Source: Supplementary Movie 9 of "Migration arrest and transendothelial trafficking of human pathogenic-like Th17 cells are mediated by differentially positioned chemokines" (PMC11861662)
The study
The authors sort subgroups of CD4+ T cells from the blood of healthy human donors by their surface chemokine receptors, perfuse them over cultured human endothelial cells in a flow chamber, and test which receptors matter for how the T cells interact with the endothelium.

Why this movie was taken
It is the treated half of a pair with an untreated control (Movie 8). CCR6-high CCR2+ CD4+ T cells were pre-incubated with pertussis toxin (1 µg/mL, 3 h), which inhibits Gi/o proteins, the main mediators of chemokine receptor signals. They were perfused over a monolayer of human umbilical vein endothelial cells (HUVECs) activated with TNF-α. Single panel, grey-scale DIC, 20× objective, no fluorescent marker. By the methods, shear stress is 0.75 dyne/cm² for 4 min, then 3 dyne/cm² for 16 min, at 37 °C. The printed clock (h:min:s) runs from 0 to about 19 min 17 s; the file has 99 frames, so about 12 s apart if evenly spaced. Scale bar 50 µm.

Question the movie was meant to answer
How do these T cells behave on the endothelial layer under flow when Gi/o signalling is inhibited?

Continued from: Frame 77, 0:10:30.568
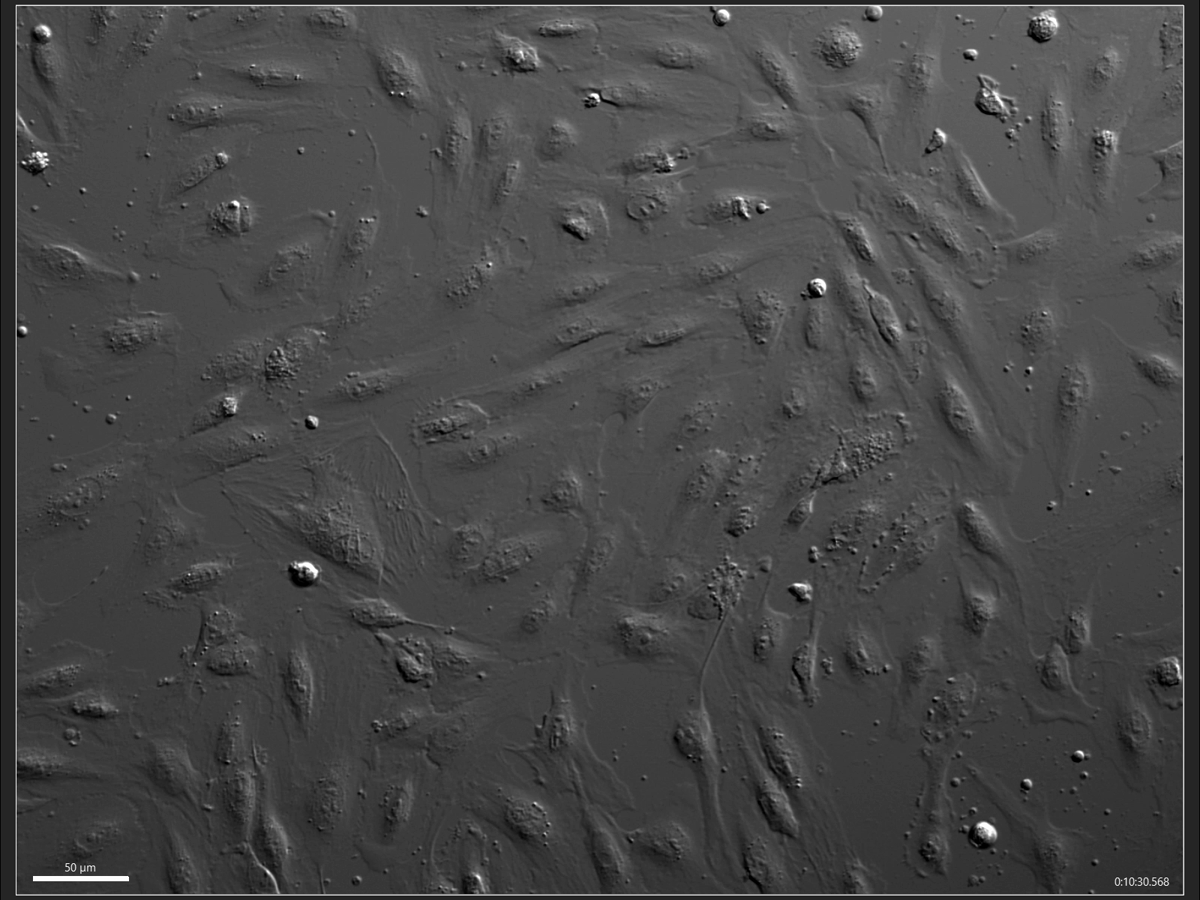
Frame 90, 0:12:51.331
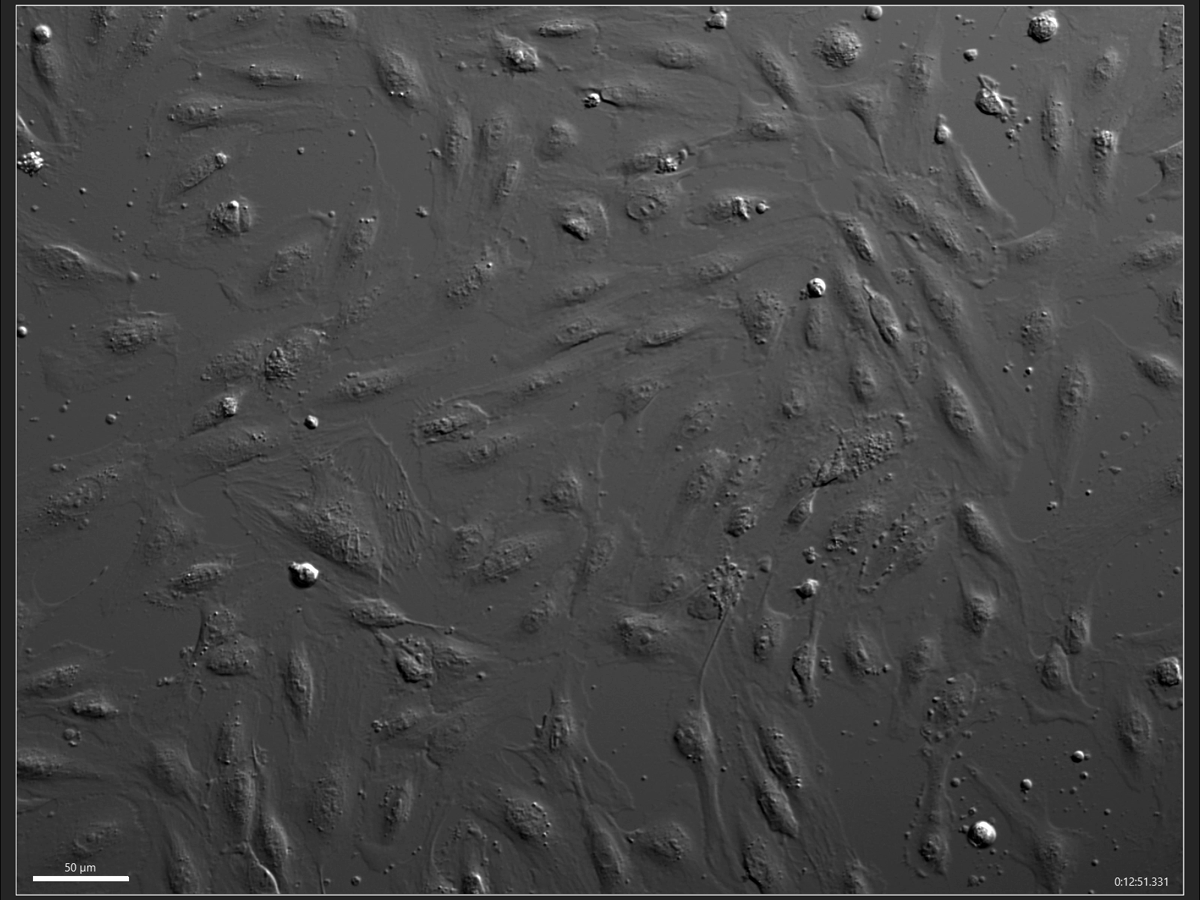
The replay has run back to 6:40 and turned forward again, so these are known events rather than new behaviour, but they show three T cells activating on different schedules under the same pertussis toxin. The upper-right cell is already stretched and crawling at 6:40. It keeps its direction as it alternates between stretched and compact shapes, but slows from roughly 6 µm/min to about 2 µm/min by 12:51. The long-held cell is compact at 6:40, buds within the next half minute and becomes lobed before it travels, and only after about 8:35 gains some 6–7 µm upstream. That order suggests actin protrusion started before adhesions could pull the cell along, probably LFA-1 on ICAM-1. The upper-edge cell is round until about 11:00, then flattens within a minute.

On the granular endothelial cell, a peaked body flattens gradually while the dark line beside it sharpens; contraction of the endothelial cell itself could contribute to this as well as the T cell lying there.

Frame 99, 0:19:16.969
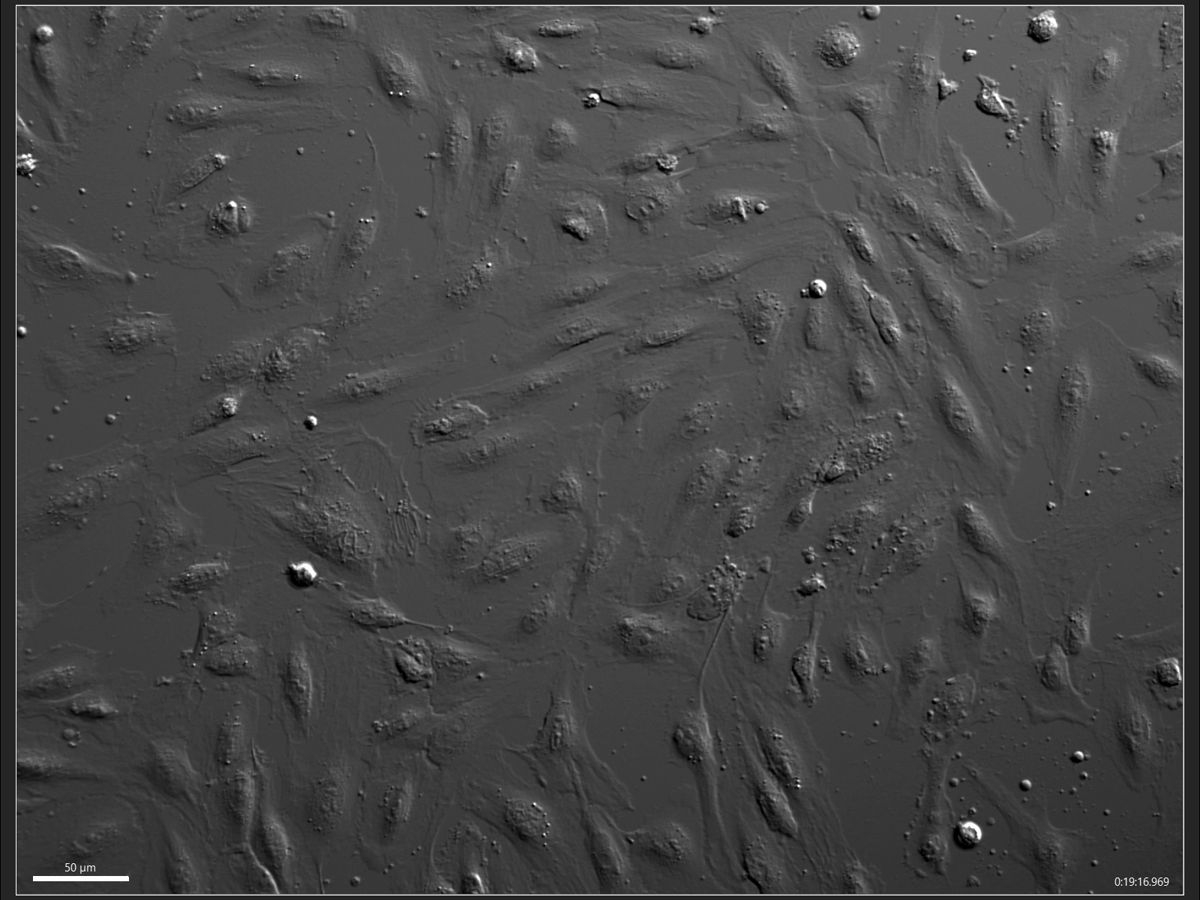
The replay now covers the end of the run again, so the T-cell events are known, but it separates continued reshaping from productive movement. The upper-right T cell makes nearly all of its roughly 20 µm advance by 16:25. It then stays within a few µm while stretching and contracting, as if actin and myosin keep cycling without a stable front. The long-held cell keeps changing between lobed, elongated and ragged forms but shifts only about 3 µm. Its relief persists, so it remains on top. Meanwhile, the round body at the lower right slips about 8 µm downstream, as drag predicts.

The endothelium is still remodelling. The broad cell left of centre loses much of its thin sheet and leaves bunched strands. Both its upstream and downstream margins draw in, which favours actomyosin contraction over peeling by flow; in other work, TNF-α raises endothelial contractility. Such retraction could open gaps, yet no T cell visibly passes through here.

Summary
TNF-α-activated endothelium, probably through selectins and VCAM-1, catches flowing T cells; Gi-coupled chemokine receptors normally help switch on integrins for arrest and crawling. T cells pass from about 0:21 and interact from about 1:14. Many pass or roll in stop-and-go steps (roughly 0.5–4 µm/s), in flow that visibly fluctuates. About ten are compact and slow at 3:27. By 4:20, after the scheduled rise in shear, about four remain; those lost were rolling or newly caught. No new capture is evident later.

The survivors had already held. The upper-right cell creeps about 5 µm upstream between 2:39 and 3:27 and is probably the crawler that covers nearly 60 µm from 4:20 to 16:25, mostly across flow, then nearly stalls. The long-held cell right of centre buds at about 7:01 and gains about 12 µm upstream by 19:17. The cell caught on the granular endothelial cell at 3:00 stretches by 3:27 and loses its relief by 6:07. The upper-edge cell, present since 1:35, spreads from about 11:10 and moves about 9 µm downstream. Transmigration is never clearly visible. After 19:42 the movie only replays, backwards and then forwards.

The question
Largely answered, qualitatively. With Gi/o signalling inhibited, these T cells still tether and roll, but few arrest firmly enough to withstand higher shear. In the untreated control (Movie 8), about 20 T cells are held at 3:57 and nearly all are still there at 4:48, many polarised and crawling; here about four of ten stay. At least three treated cells still adhere, reshape or crawl (3:27, 9:41, 13:15), and the cell on the granular endothelial cell may have spread or slipped under, unproven. This matches related work on human CD8α+ memory-phenotype T cells, where the toxin spared rolling, roughly halved arrest and eliminated transmigration, leaving a resistant "baseline" arrest (PMC5869018). One field per condition cannot give the size of the defect: cell supply may differ, and the shear rise falls in a 53 s gap.

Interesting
First, the crawler and the long-held cell move across or against flow, as T cells using LFA-1–ICAM-1 do on HUVECs (PMC6527389), while the upper-edge cell moves with it. I am fairly sure of the movement, not the cause. Residual Gi signalling, Gi-independent integrin activity or the toxin's own B subunit, which can activate T cells (PMC3202852), could drive it. LFA-1 or VLA-4 blockade, a B-subunit control and a calcium-flux test of residual Gi signalling would separate these.

Second, the survivors activate on different schedules: the crawler by about 3:27, the long-held cell from 7:01, the upper-edge cell near 11:10. This could reflect local endothelial ligands or variable Gi inhibition. The timing is fairly secure, but three cells prove little. Tracking many cells with an integrin-activation reporter and staining the ligands beneath them would test it.

Third, a broad endothelial cell left of centre, wrinkled from the start, withdraws its sheet into strands by 16:25. TNF-α-driven contraction, perhaps aided by shear, is likely; photodamage or toxin carryover is possible. ROCK inhibition, VE-cadherin imaging and controls without T cells, flow or toxin would help.

